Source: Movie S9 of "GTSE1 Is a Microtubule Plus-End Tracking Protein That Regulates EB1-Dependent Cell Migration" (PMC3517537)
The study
The authors tag GTSE1, a protein found on interphase microtubules, with GFP and film it in living cultured cells to learn where it sits on microtubules, what controls this, and what the protein does in the cell.

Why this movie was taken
To follow GTSE1 in cells leaving mitosis. Human U2OS cells stably express GTSE1-GFP and EB3-mCherry (a marker of growing microtubule plus ends); DNA is stained with Hoechst. No drug or RNAi treatment is mentioned. Filming covers metaphase cells going into anaphase. Short time-lapse bursts were taken every 3 minutes and stitched together, so there are time jumps between bursts; the interval within a burst is not given and no clock is printed. There are two side-by-side panels of the same field: left, one channel in grey; right, a colour-tinted view. The panels are not labelled; left is probably GTSE1-GFP and right probably EB3-mCherry (reddish) with DNA (whitish), but this is not certain. Scale bar 10 µm.

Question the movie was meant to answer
Where is GTSE1 relative to growing microtubule ends as a cell leaves mitosis, and does this change over time?

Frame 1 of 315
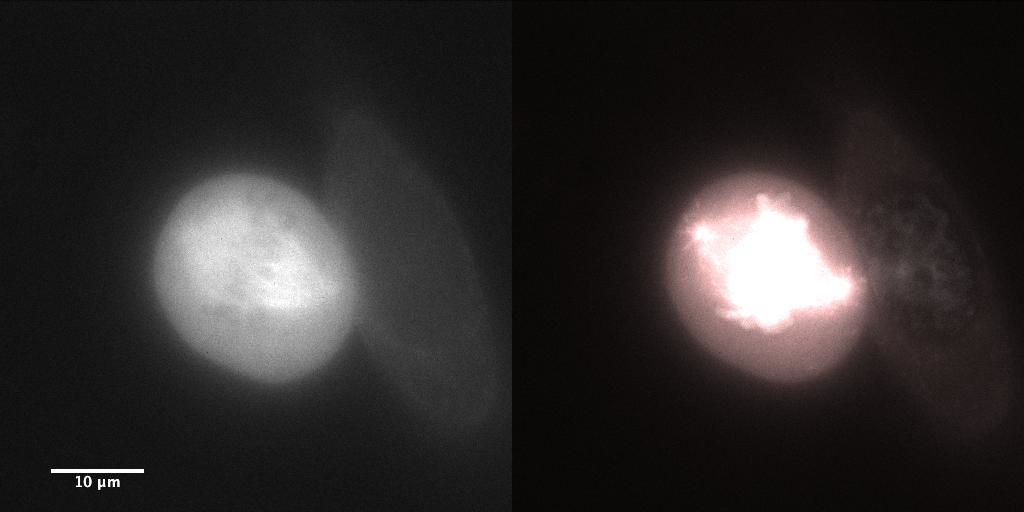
A U2OS cell is in mitosis, rounded to about 20 µm across beside a flat, dimmer cell that is probably in interphase. Its spindle has two poles about 16 µm apart, one of them near the neighbour, with a broad mass of signal between them that is probably the Hoechst-stained chromosomes, consistent with metaphase. EB3, which binds only the growing ends of microtubules, marks a bright focus with short rays at the far pole, as expected where microtubules nucleate and grow outward. Saturation merges EB3 and DNA in the middle, so the plate and its alignment cannot be judged.

GTSE1 (probably the single-channel panel) is mostly dispersed through the cytoplasm. It is modestly richer over the spindle, especially the half toward the neighbour, and weaker in patches near the chromosomes. I see no clear GTSE1 comets matching the EB3 aster, though out-of-focus light from a thick round cell could hide faint ones.

In other work, +TIP proteins ride growing ends by binding EB1-family proteins, and mitotic kinases such as CDK1 can block that binding by phosphorylation. At anaphase, cyclin B destruction lowers CDK1 activity and phosphatases reverse its marks. The movie tests whether GTSE1's relation to growing ends changes across that switch.

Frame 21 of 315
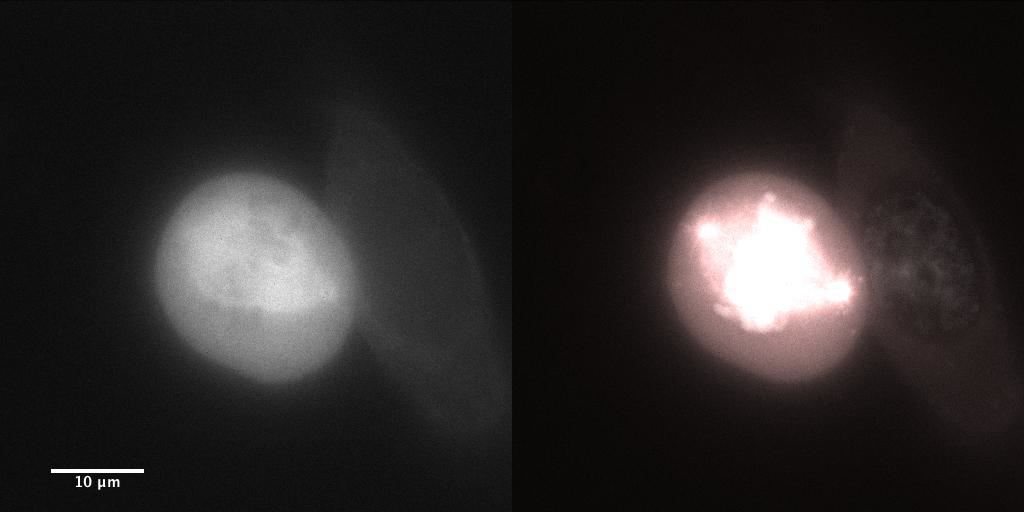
The cell stays in metaphase: its poles remain about 16 µm apart, the chromosome mass between them has not split, and the cell is still round. Within one short burst this is expected, because a metaphase spindle holds its length while its microtubules keep turning over. EB3 spots come and go around the poles and along the ragged spindle edge, with a slight overall outward bias, as continued plus-end growth would produce; saturation hides them inside the spindle.

GTSE1 keeps the same pattern, enriched over the half-spindle toward the neighbour and now tapering more clearly to that pole. This suggests weak association with spindle microtubules, although soluble protein held in the spindle region could look similar. GTSE1 shows no outward movement from either pole, consistent with mitotic phosphorylation limiting its plus-end binding, which this movie cannot show directly. The slight GTSE1 dimming is shared by the empty background, so it is probably an illumination or bleaching effect, not protein loss.

The neighbour's rounded, reticulated DNA signal supports an interphase nucleus, giving a useful comparison. EB3 spots draw short tracks through its flat cytoplasm, as growing ends should, but its GTSE1 is too faint to judge comets confidently.

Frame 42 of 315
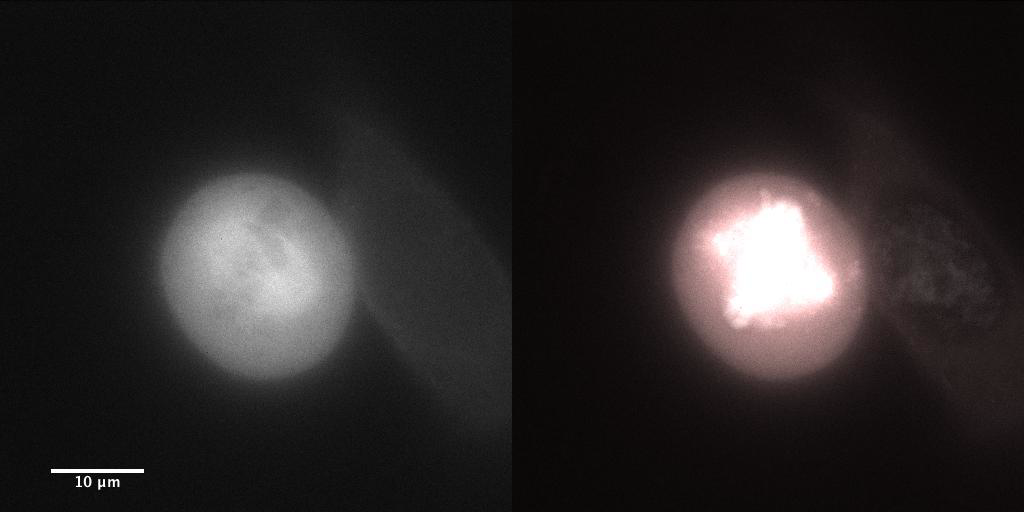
The cell is still in metaphase about 3 minutes on: one gap between bursts falls early in this interval, and the chromosome mass has not separated into two sets. Across that gap the spindle's apparent pole-to-pole distance drops from about 16 to 13 µm, then stays put for the rest of the burst. Spindle rocking or tilting, common in metaphase, could foreshorten it, but the neighbour's nucleus and edge change at the same jump, so a different focal plane is at least part of the cause. I would not read this as real spindle shortening.

GTSE1 now looks more evenly dispersed, with a modest rise over the spindle centre and neighbour-side half and darker streaks near the chromosomes. Its earlier taper to the pole has gone, so that pattern was weak or focus-dependent evidence for spindle binding. Faint EB3 specks near the neighbour-facing cortex may be astral microtubule ends; I see no matching GTSE1 there. Anaphase, and any GTSE1 switch, has not visibly begun.

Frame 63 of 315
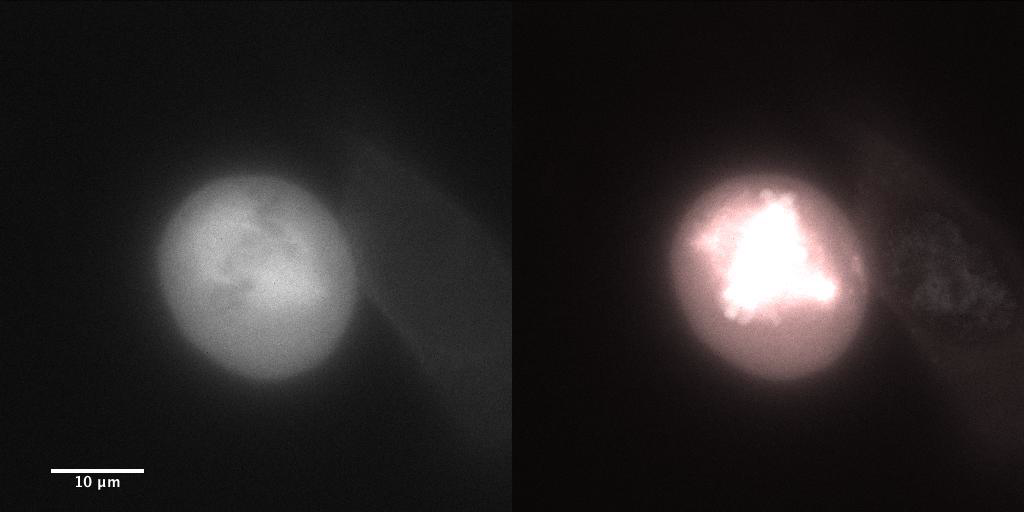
The cell is still in metaphase: its chromosomes have not split, and they now read as a plate. A dense band, probably Hoechst-stained DNA, lies nearly at right angles to the pole-to-pole axis, and the far half-spindle stands apart from it as a dimmer, EB3-rich wedge. Most of this appears early and then sharpens, so a burst gap with a focus or tilt change is likely, helped by reduced saturation. The poles now lie about 15 µm apart, supporting the earlier view that the drop to 13 µm was not real shortening.

GTSE1 is weakest along the same band, probably because packed chromosomes exclude it, and modestly richer on both sides, tapering toward the neighbour-side pole. This revives the case for weak spindle association, though soluble protein displaced by chromosomes could look similar.

A small, probably EB3-positive patch stays at the neighbour-facing cortex, perhaps where astral ends arrive. GTSE1 shows no matching spot or comets, so no switch is visible.

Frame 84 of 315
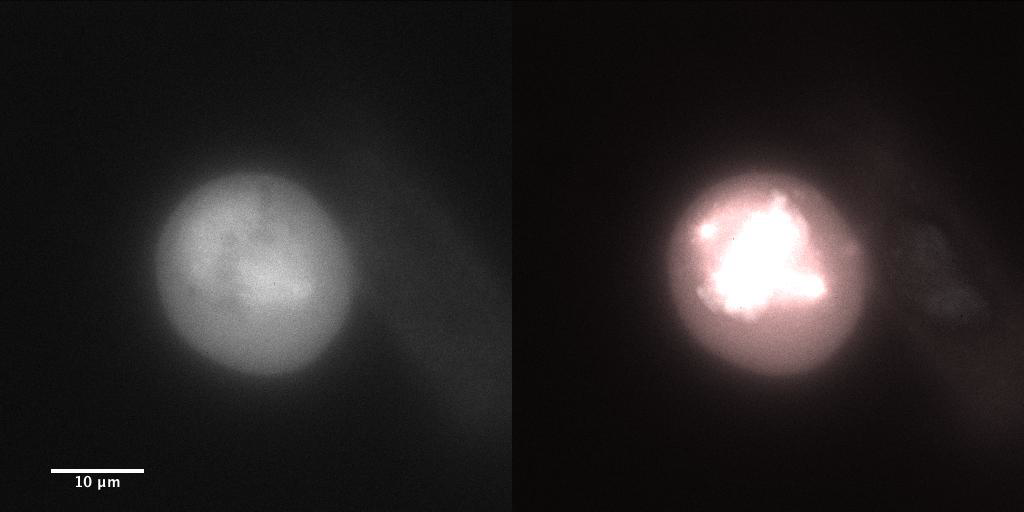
The cell is still holding metaphase: its chromosomes stay as one mass, and it remains round. The only clear change is an early jump, after which the spindle barely alters. The neighbour's nucleus blurs at that jump, so the focal plane probably moved, most likely away from the coverslip. The poles now read about 14 µm apart, which I would not call shortening.

This plane resolves the far pole as a compact EB3 focus that persists through the burst, as expected where many microtubules start growing around a centrosome. GTSE1 shows no matching focus, only its diffuse pool, a modest rise over the neighbour-side half-spindle and darker patches near the chromosomes. That argues against strong GTSE1 recruitment to this pole, though weak binding to spindle microtubules remains possible.

The cortical EB3 patch I noted earlier vanishes at the jump, and only a faint spot appears nearby late on, so it is weak evidence for astral ends. I see no GTSE1 comets.

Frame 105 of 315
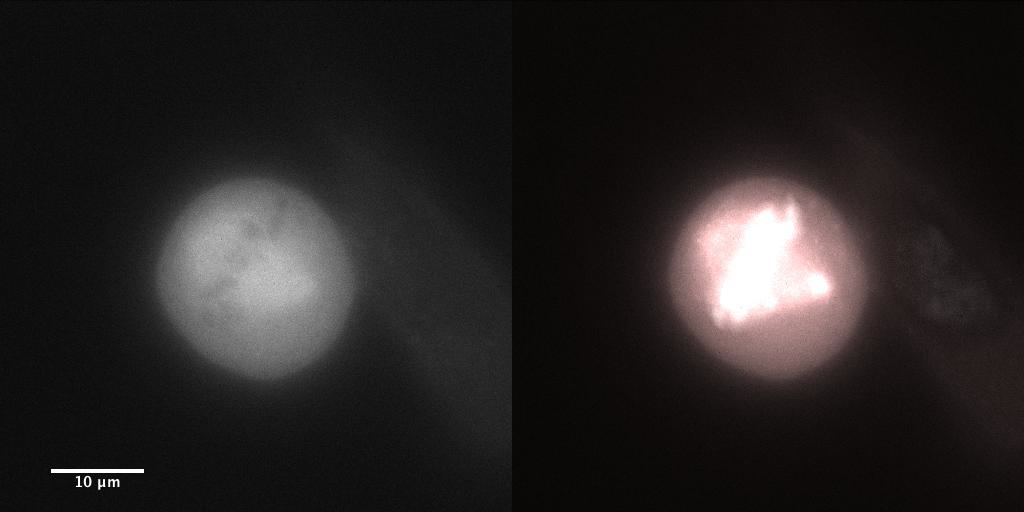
The cell is still in metaphase: its chromosomes form one unsplit plate, about 15 µm long and roughly crosswise to the spindle. The view changes in one early jump and then only sharpens slightly, so this is probably a burst gap with a focus or tilt change, not plate movement. The far pole's EB3 focus blurs at that jump, while the neighbour-side pole soon stands out as a compact focus at the tip of a tapering half-spindle. Since the neighbour's nucleus also sharpens a little, the spindle is probably tilted, with this pole nearer the coverslip. That explains why the apparent pole spacing has wandered.

GTSE1's dark patches now lie along the plate, strengthening the case that chromosomes exclude it. Its modest rise over the neighbour-side half-spindle persists but does not peak at the pole as EB3 does, so strong recruitment there is unlikely too. I see no GTSE1 comets; anaphase and any switch have yet to appear.

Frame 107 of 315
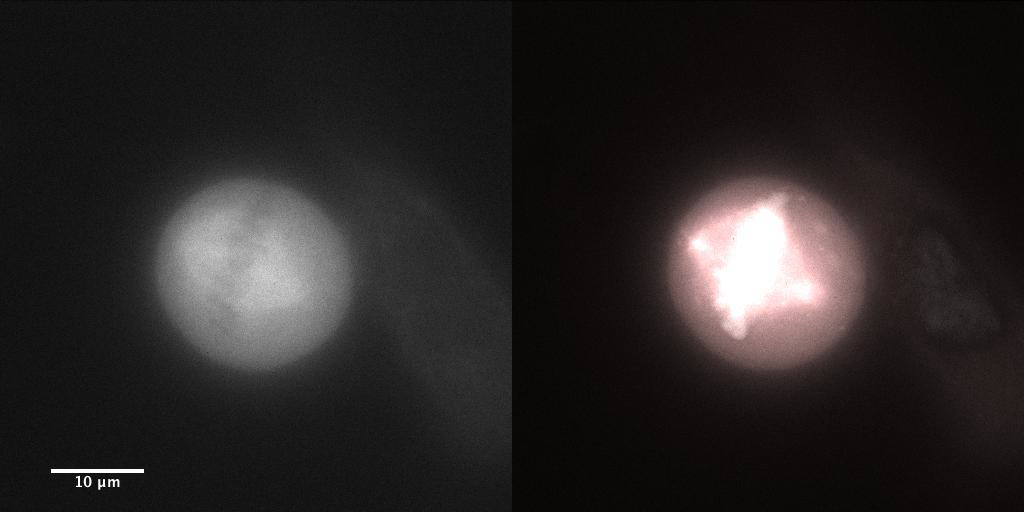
The cell is still in metaphase, with chromosomes in one unsplit plate and EB3 concentrated at both ends of a bipolar spindle. The far pole reappears as a compact focus in a single jump while the neighbour-side pole softens, and then both hold steady. That fits another burst gap with a focus or tilt change, not new microtubule growth at one pole. The plate looks slightly rotated but remains roughly perpendicular to the pole-to-pole axis. The poles now read about 13 µm apart; with tilt unresolved, I would not call this shortening.

GTSE1's dark band still follows the plate, and its modest rise now covers both half-spindles. The earlier neighbour-side bias was therefore probably at least partly focal, not a real asymmetry. GTSE1 still shows no peak at either EB3 focus.

Faint, probably EB3-positive specks appear in the cytoplasm outside the spindle, perhaps astral ends. I see no matching GTSE1 comets, so no switch is evident.

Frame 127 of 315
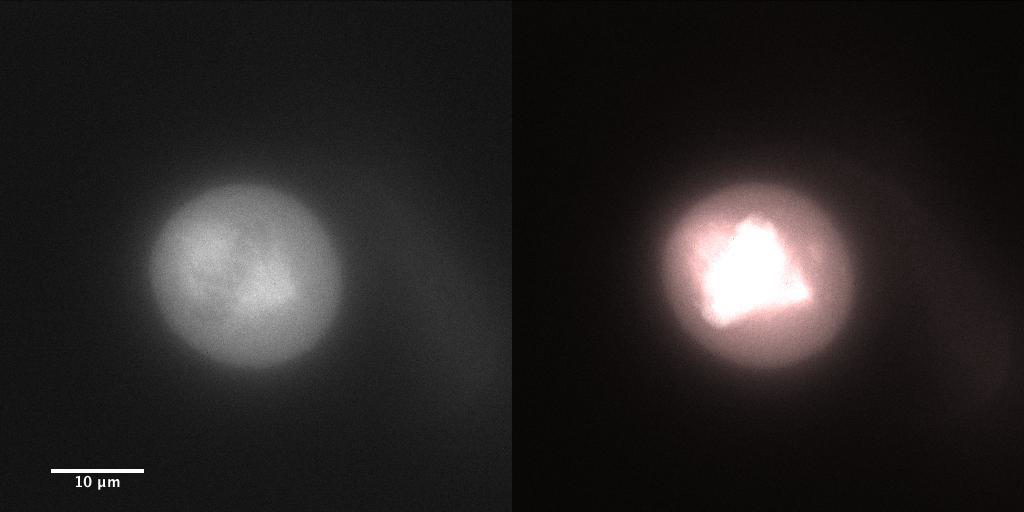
The cell holds metaphase through almost the whole interval. Its plate and both EB3-rich poles stay in place while small, probably EB3-positive specks in the neighbour-side cytoplasm shift between frames. That fits a steady-state spindle with astral ends still growing outward, though I cannot track any single end. GTSE1 shows no matching specks, only its diffuse pool and a modest rise over both half-spindles.

One late jump then makes the chromosome mass look shorter and much broader along the spindle axis, and hides the far pole's focus. Early anaphase could broaden it, but I see no gap between two sets. The neighbour's nucleus vanishes at the same jump, so a focus or tilt change across a burst gap is more likely.

In the new plane GTSE1 is again brightest in a wedge toward the neighbour-side pole, where the EB3 signal also tapers. The bias returning with focus supports a focal cause. GTSE1 still forms no comets, so no switch is visible.

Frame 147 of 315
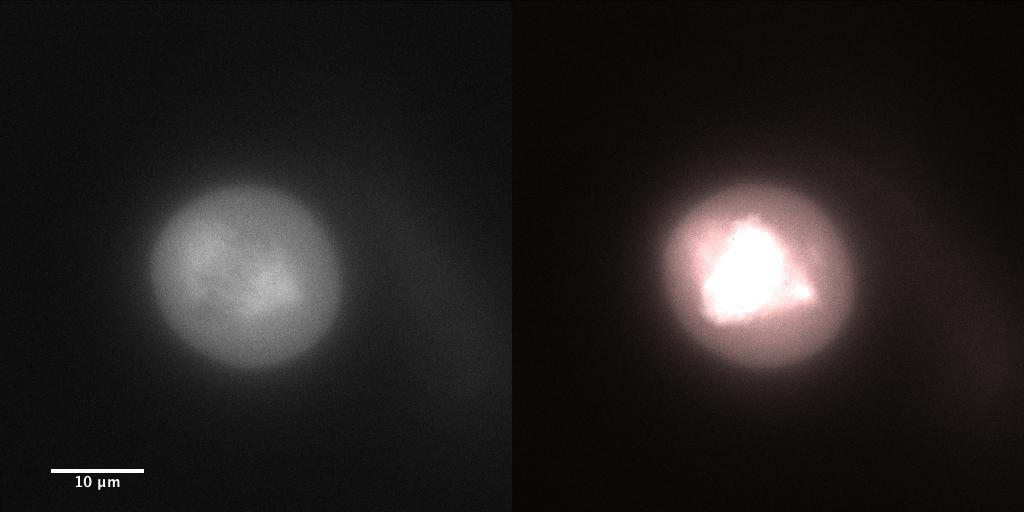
The cell is still holding a metaphase-like spindle, with little visible change in this interval. Its chromosome mass stays undivided and no second set moves away. That gives no support to early anaphase as the cause of the broadening in the last note, though a burst may be too short to show slow separation, and saturation could hide a narrow gap.

GTSE1 keeps its wedge in the neighbour-side half-spindle, with an edge that follows the tapering EB3 signal, and a softer patch beyond the dark chromosome zone where EB3 is also hazily raised. Because the wedge holds its shape throughout, it is more likely a real spindle-region enrichment than noise. Weak binding along microtubules would explain it, but soluble protein retained there still could too.

GTSE1 does not sharpen into a peak at the EB3-rich pole tip, and I see no comets, so no switch in its plus-end behaviour is evident. Both signals fade slightly, probably from bleaching.

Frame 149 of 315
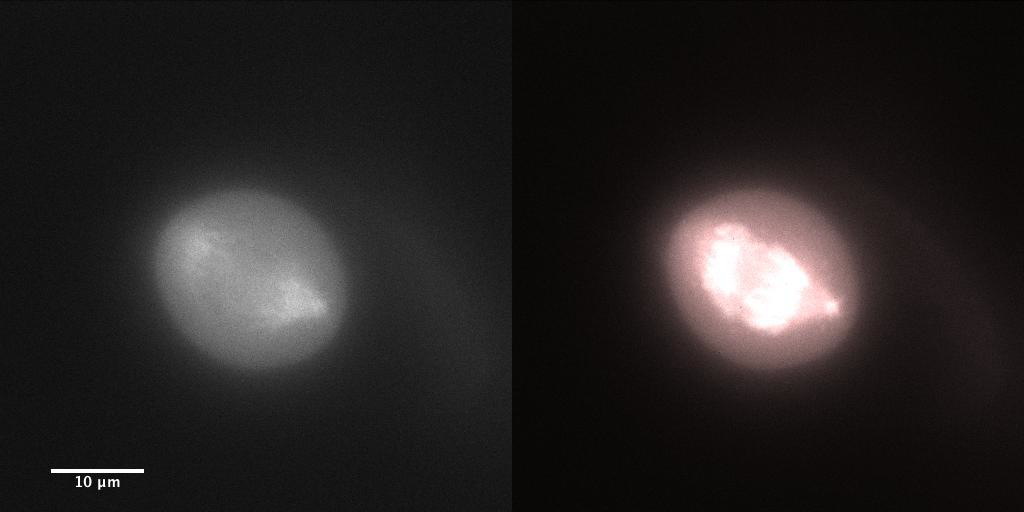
The cell has entered anaphase. In one jump, probably a burst gap of about 3 minutes, its single chromosome mass becomes two sets with centres about 6 µm apart and a dimmer zone between them. Sister chromatids have therefore separated, which in other work requires APC/C to trigger separase and destroy cyclin B. The cell also lengthens slightly along the spindle axis, and the neighbour-side EB3 focus now lies closer to the cortex, consistent with early spindle elongation, though tilt may contribute.

GTSE1 changes with this transition. It now forms a streaked, tapering wedge that reaches the neighbour-side pole, plus a brighter patch toward the far pole. Focus may help, but GTSE1 did not peak at this pole in metaphase even when EB3 was sharp there. Stronger microtubule binding is now more likely than retained soluble protein, probably because falling CDK1 activity lets phosphatases release a block. I see no distinct comets, so plus-end tracking is not yet shown.

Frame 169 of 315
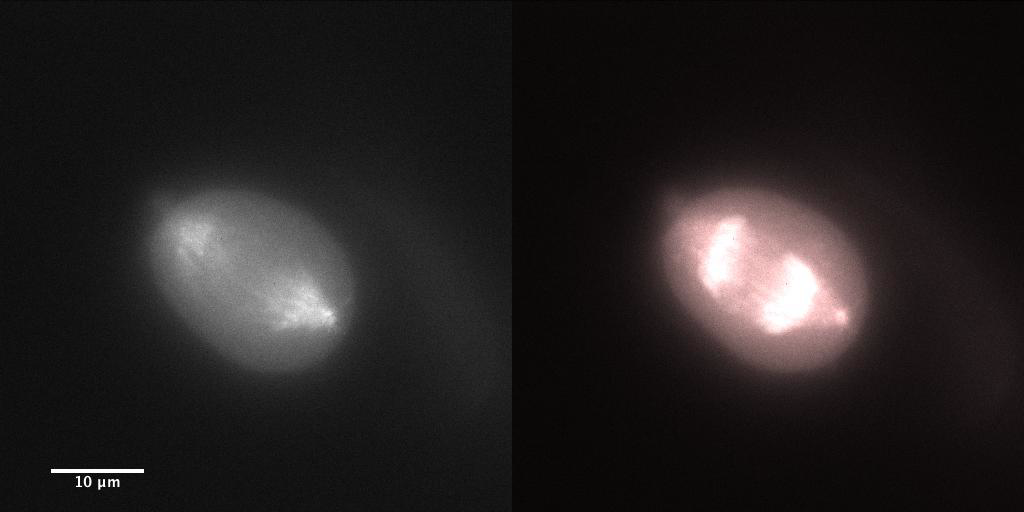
The cell is moving through anaphase: its chromosome sets part slightly within the burst, then reach centres about 8.5 µm apart in one late jump, probably a gap of about 3 minutes. The near set ends only slightly closer to its pole while the cell lengthens along the spindle axis. Spindle elongation (anaphase B) therefore probably contributes alongside chromosome-to-pole movement, though the far pole is too unclear to measure pole spacing.

GTSE1 strengthens on the spindle across the same gap. It now forms distinct streaks converging on a bright point at the neighbour-side pole, near the EB3 focus, and a streaked patch at the far pole. Contrast rises at both ends despite bleaching, which supports microtubule binding over trapped soluble protein, although focus may help. Continuing loss of CDK1 phosphorylation is the likely cause. GTSE1 is not clearly enriched between the chromosome sets.

During the burst, GTSE1's frame-to-frame flicker around the poles begins to coincide with EB3's (correlation about 0.1-0.15, against 0.02-0.07 in metaphase). That is an early hint that GTSE1 is meeting the same growing ends, but its flicker shows no clear outward movement yet, so lattice binding and plus-end tracking remain unseparated. A faint protrusion near the far pole may be a polar bleb.

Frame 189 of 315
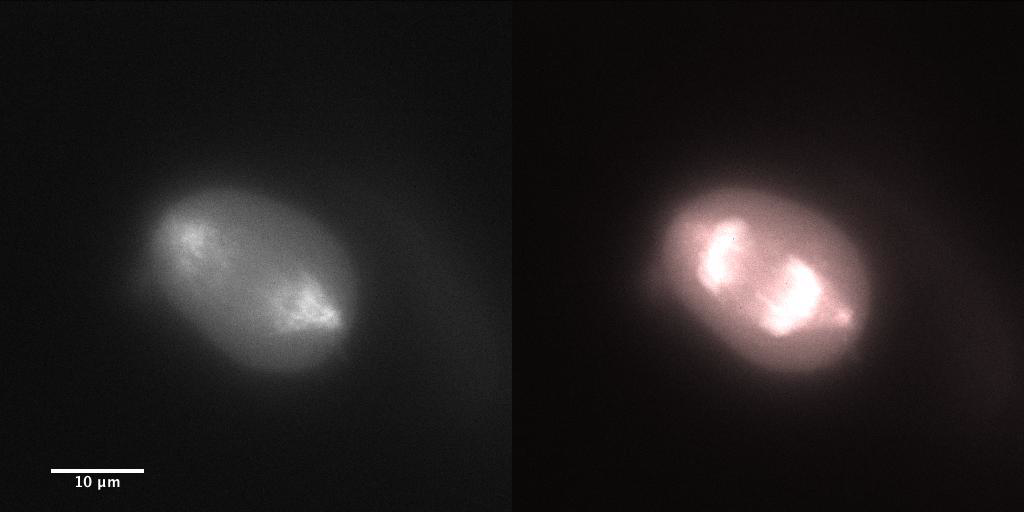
The cell continues through anaphase, slowly within this burst: its chromosome sets drift from about 8.5 to roughly 9 µm apart, while the near set's distance to its EB3 focus barely changes. That favours spindle elongation over further chromosome-to-pole movement, though the shift is close to my measuring error. The far set bows more clearly toward its pole with its ends trailing, as expected when kinetochores lead and the outer chromosomes and arms lag.

GTSE1 stays in streaked patches at both poles, converging near the EB3 focus. Around the neighbour-side pole its flickering features now drift outward, away from the pole, and coincide in time and place with EB3's fluctuations (correlation about 0.3, against less than 0.1 in metaphase). That is the first sign that some GTSE1 travels with growing microtubule ends, although I cannot follow a single comet and the far pole shows no clear drift yet. The midzone remains without clear GTSE1 enrichment.

The protrusion at the far pole fades while a faint bulge grows on the adjacent flank. This supports polar blebs, which in other dividing cells probably relieve pressure as the cortex contracts. I see no furrow yet.

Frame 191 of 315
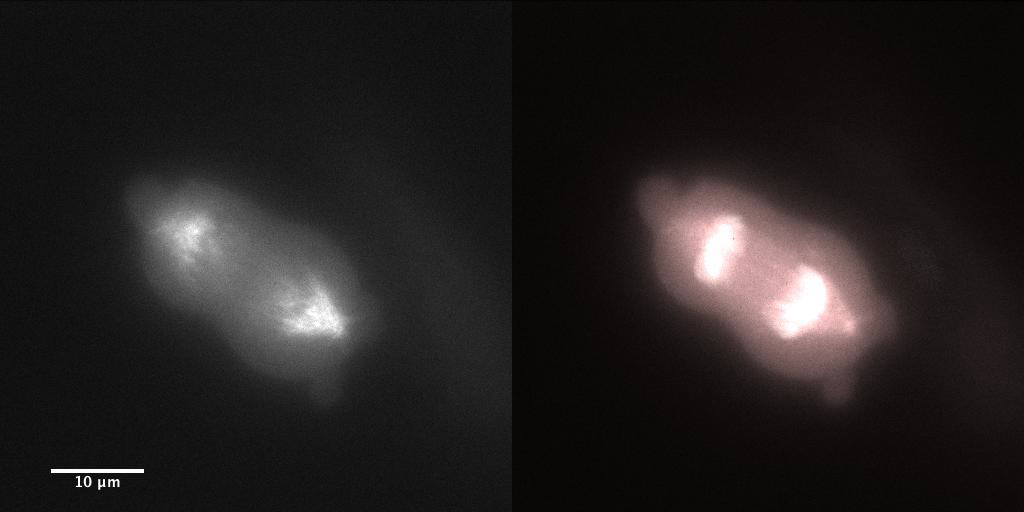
The cell has begun cytokinesis. In one jump, probably a gap of about 3 minutes, its smooth oval outline pinches on both flanks between the chromosome sets, narrowing the equator from roughly 16 to 11-12 µm. A contractile actomyosin ring, placed by RhoA signalling from the central spindle, probably drives this; none of these is labelled here. Rounded blebs now stand out at both poles, strengthening the earlier bleb reading and the idea that equatorial squeezing raises pressure behind a softer polar cortex.

The chromosome sets reach nearly 11 µm apart while the near set stays about 5.5 µm from its EB3 focus, so anaphase B spindle elongation is the better explanation.

GTSE1 brightens again relative to cytoplasm, its streaks fanning from both poles and flanking the near chromosomes. That extends the rise in microtubule binding as mitotic phosphorylation presumably falls. GTSE1 still lacks clear midzone enrichment, and I cannot resolve moving comets across these few frames.

